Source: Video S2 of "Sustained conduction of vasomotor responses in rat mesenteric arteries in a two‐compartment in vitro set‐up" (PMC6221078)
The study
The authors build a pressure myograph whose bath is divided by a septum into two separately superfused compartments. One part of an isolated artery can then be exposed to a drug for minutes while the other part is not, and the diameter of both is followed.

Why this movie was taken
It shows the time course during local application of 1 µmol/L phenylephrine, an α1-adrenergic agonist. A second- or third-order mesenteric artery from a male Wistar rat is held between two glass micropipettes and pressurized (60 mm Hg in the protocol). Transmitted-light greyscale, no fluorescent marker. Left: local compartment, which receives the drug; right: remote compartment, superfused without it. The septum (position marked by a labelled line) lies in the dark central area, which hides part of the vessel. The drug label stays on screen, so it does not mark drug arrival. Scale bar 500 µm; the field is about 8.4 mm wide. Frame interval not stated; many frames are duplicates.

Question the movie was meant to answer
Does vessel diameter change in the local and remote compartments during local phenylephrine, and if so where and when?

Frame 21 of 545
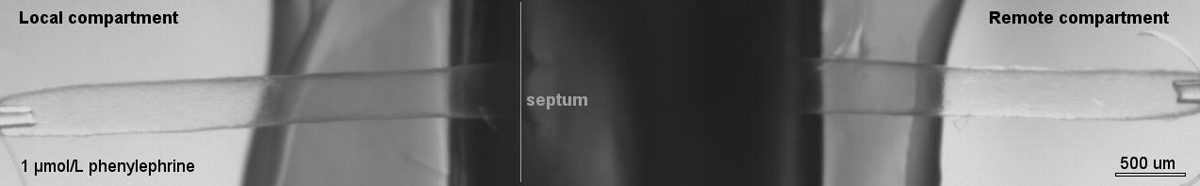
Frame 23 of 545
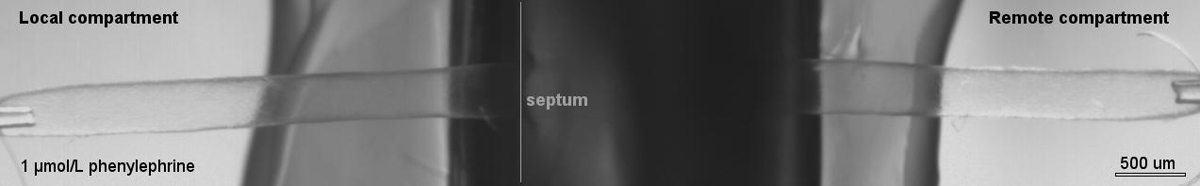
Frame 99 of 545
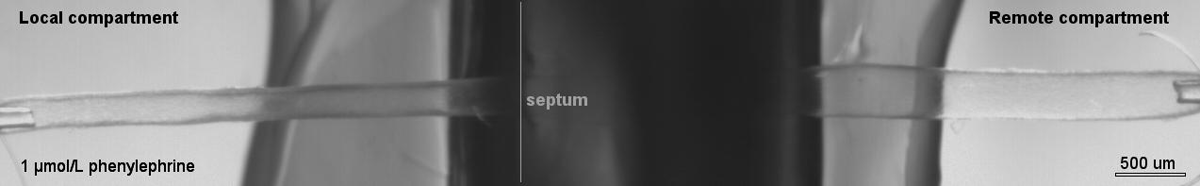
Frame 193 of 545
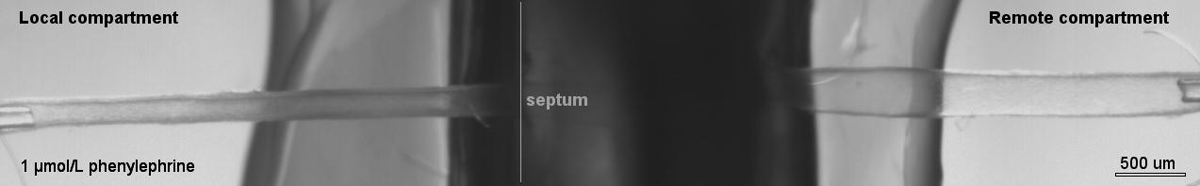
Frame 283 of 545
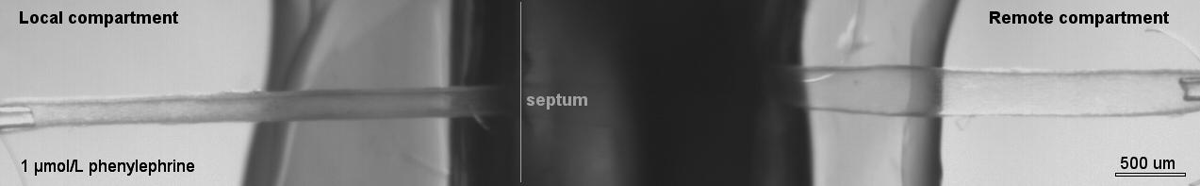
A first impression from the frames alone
The transient remote contraction appears to stop at the outer seal border. During the two strong remote contractions (near frames 140 and 207), the wall in the open bath narrows almost as a block. The wall just inside the outer seal border stays widest, and the step in diameter lies close to that border. The baseline shows no such step. A conducted signal from the local side should weaken smoothly with distance and should not be stronger beyond a less constricted band. The match to a chamber boundary suggests that exposure to the remote bath (trace phenylephrine, flow, gas or temperature) sets which muscle contracts. A mechanical break at the border, where the seal restrains the covered wall, could also do it. This points to bath exposure more directly than the two-zone pattern alone.

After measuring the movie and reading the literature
Remote artery contractions fade near the seal edge
In one rat artery given a constrictor drug on one side only, the wall in the drug-free bath contracted twice for a short time while a band of wall just inside the seal edge hardly moved; the first contraction changed sharply near that edge, but the second faded gradually beyond it, and the cause is untested.

The tests that would name a cause (small-molecule dye, remote-only alpha1-blocker, moved border, calcium or voltage) cannot be run on these files. What follows is one vessel and two contractions.

Seen: the remote artery does not narrow as a simple fading response. After local phenylephrine the wall nearest the septum narrows slowly and stays narrow. A band just inside the outer seal border narrows only 5-8%. The open wall contracts twice, by up to 27-28%, and partly relaxes. The band is spared in 2 of 2 contractions.

The stronger claim, that contraction stops at the border, holds in 1 of 2. At frame 140 about 74% of the step is complete by x=955; at frame 207 about 28%, and that contraction fades over about 0.9 mm of open bath. The border did not move. Against a sharp edge even in the first event, constriction already increases toward the border inside the seal, and the relaxing part grows gradually outside. Against my own reading, the half-point also shifts within the first contraction, and without baseline division most windows put it at or inside 950; only the change in steepness survives both ways. The border itself is hidden in 28 unreadable columns.

The acetylcholine movie, apparently the same mount, is a control rather than a replicate. With phenylephrine in both baths the covered wall closes as far as the open wall, then reopens. So it is neither clamped nor dead. Dilation crosses the border nearly smoothly at first, then lasts inside and fades outside. In the K+ movie remote diameter stays within about 1% while the local wall halves, but that vessel has a different agonist and no comparable border.

Inferred: open-wall onset is near-simultaneous over about 1 mm and precedes the nearer spared band, though small amplitudes delay thresholds. This fits a phasic contraction of open wall (about 40%) or a bath influence (about 35%). Published vasomotion here is fast and matched across the septum, unlike these two slow one-sided events. Trace drug is opposed by the 0.023% leak, but that test used 500 kD dextran, and the chamber's appearance shifted around the second contraction. I cannot tell between them.

The source's Figure S2 already plots one covered and one open site, including both transients, without discussing them. Restricted and regenerative spread, and phenylephrine vasomotion, are known in these arteries. What remains new is the full profile, in one vessel.

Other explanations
Bath exposure (trace phenylephrine, flow, gas, temperature), about 35%. For: the open wall falls 5% some 30-50 frames before the spared band; the leak test used 500 kD dextran, which may understate a small drug; the inner dark edge moved from 823 to 813 and covered background rose from about 150 to 177 in frames 175-205, overlapping the second contraction. Against: reported leak 0.023%, 0.23 nmol/L here by calculation, and full-length arteries barely respond at 10 nmol/L; the response relaxes while the label stays; in s008 with drug in both baths covered wall narrowed first (49.0-49.8 px against about 52-53.6 px at frame 41), which argues against a strong diffusion shield unless conduction from the local side caused the lead. The optical shift begins about 80 frames after the first contraction.

Fixed local difference of wall (stump, damage, stretch), about 15%. For: loop and border stay nearly together, so one movie cannot separate them. Against: the same region constricts and dilates widely in s008; step steepness changes.

Mechanical restraint, about 5%. Against: covered wall closes to 20-21 px, as open wall does, and reopens.

Optical distortion as main cause, about 5%. For: 28 hidden columns; the border slid 859 to 943 in frames 1-10, so it is a movable edge, perhaps meniscus or latex fold (inference). Against: small offsets at baseline and full constriction; step changes with the border still.

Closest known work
PMC6221078 (opened, source) is nearest: same recording, with covered and open sites plotted in Figure S2. Left as new: the continuous spatial profile, the spared band between two constricting zones, and the changing steepness at an unmoved border, in one vessel.

PMC6169741 (opened, passages): rat mesenteric arteries, focal KCl; spread is restricted unless regenerative action potentials are enabled, then about 3 mm/s over 3 mm. Same: restricted versus whole-segment contraction. Different: drug, K+ channels blocked, no border or spared band.

PMC7418934 (opened, passages): phenylephrine vasomotion, and spikes at nanomolar phenylephrine after NO loss. Same: phasic contraction. Different: no partition or spatial profile.

PMC13487014 (not opened; search abstract only): conduction protocol in human cerebral arteries.

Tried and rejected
Mechanical restraint: against, full closure of covered wall in s008. Pure optical step: against, small baseline and full-constriction offsets. "Both contractions stop at the border": failed, 1 of 2. Exact repeated frames: none among 545 decoded. First s008 open-wall baseline locked on to the label; re-measured, faulty normalized values unused. Dark-spot matching failed (correlation about 0.5-0.9, shifts often at the limit), so the loop was used. s005 negative now measured with its local side as positive control. Searches returned no report of a contraction step at a seal border; titles, abstracts and open papers only.

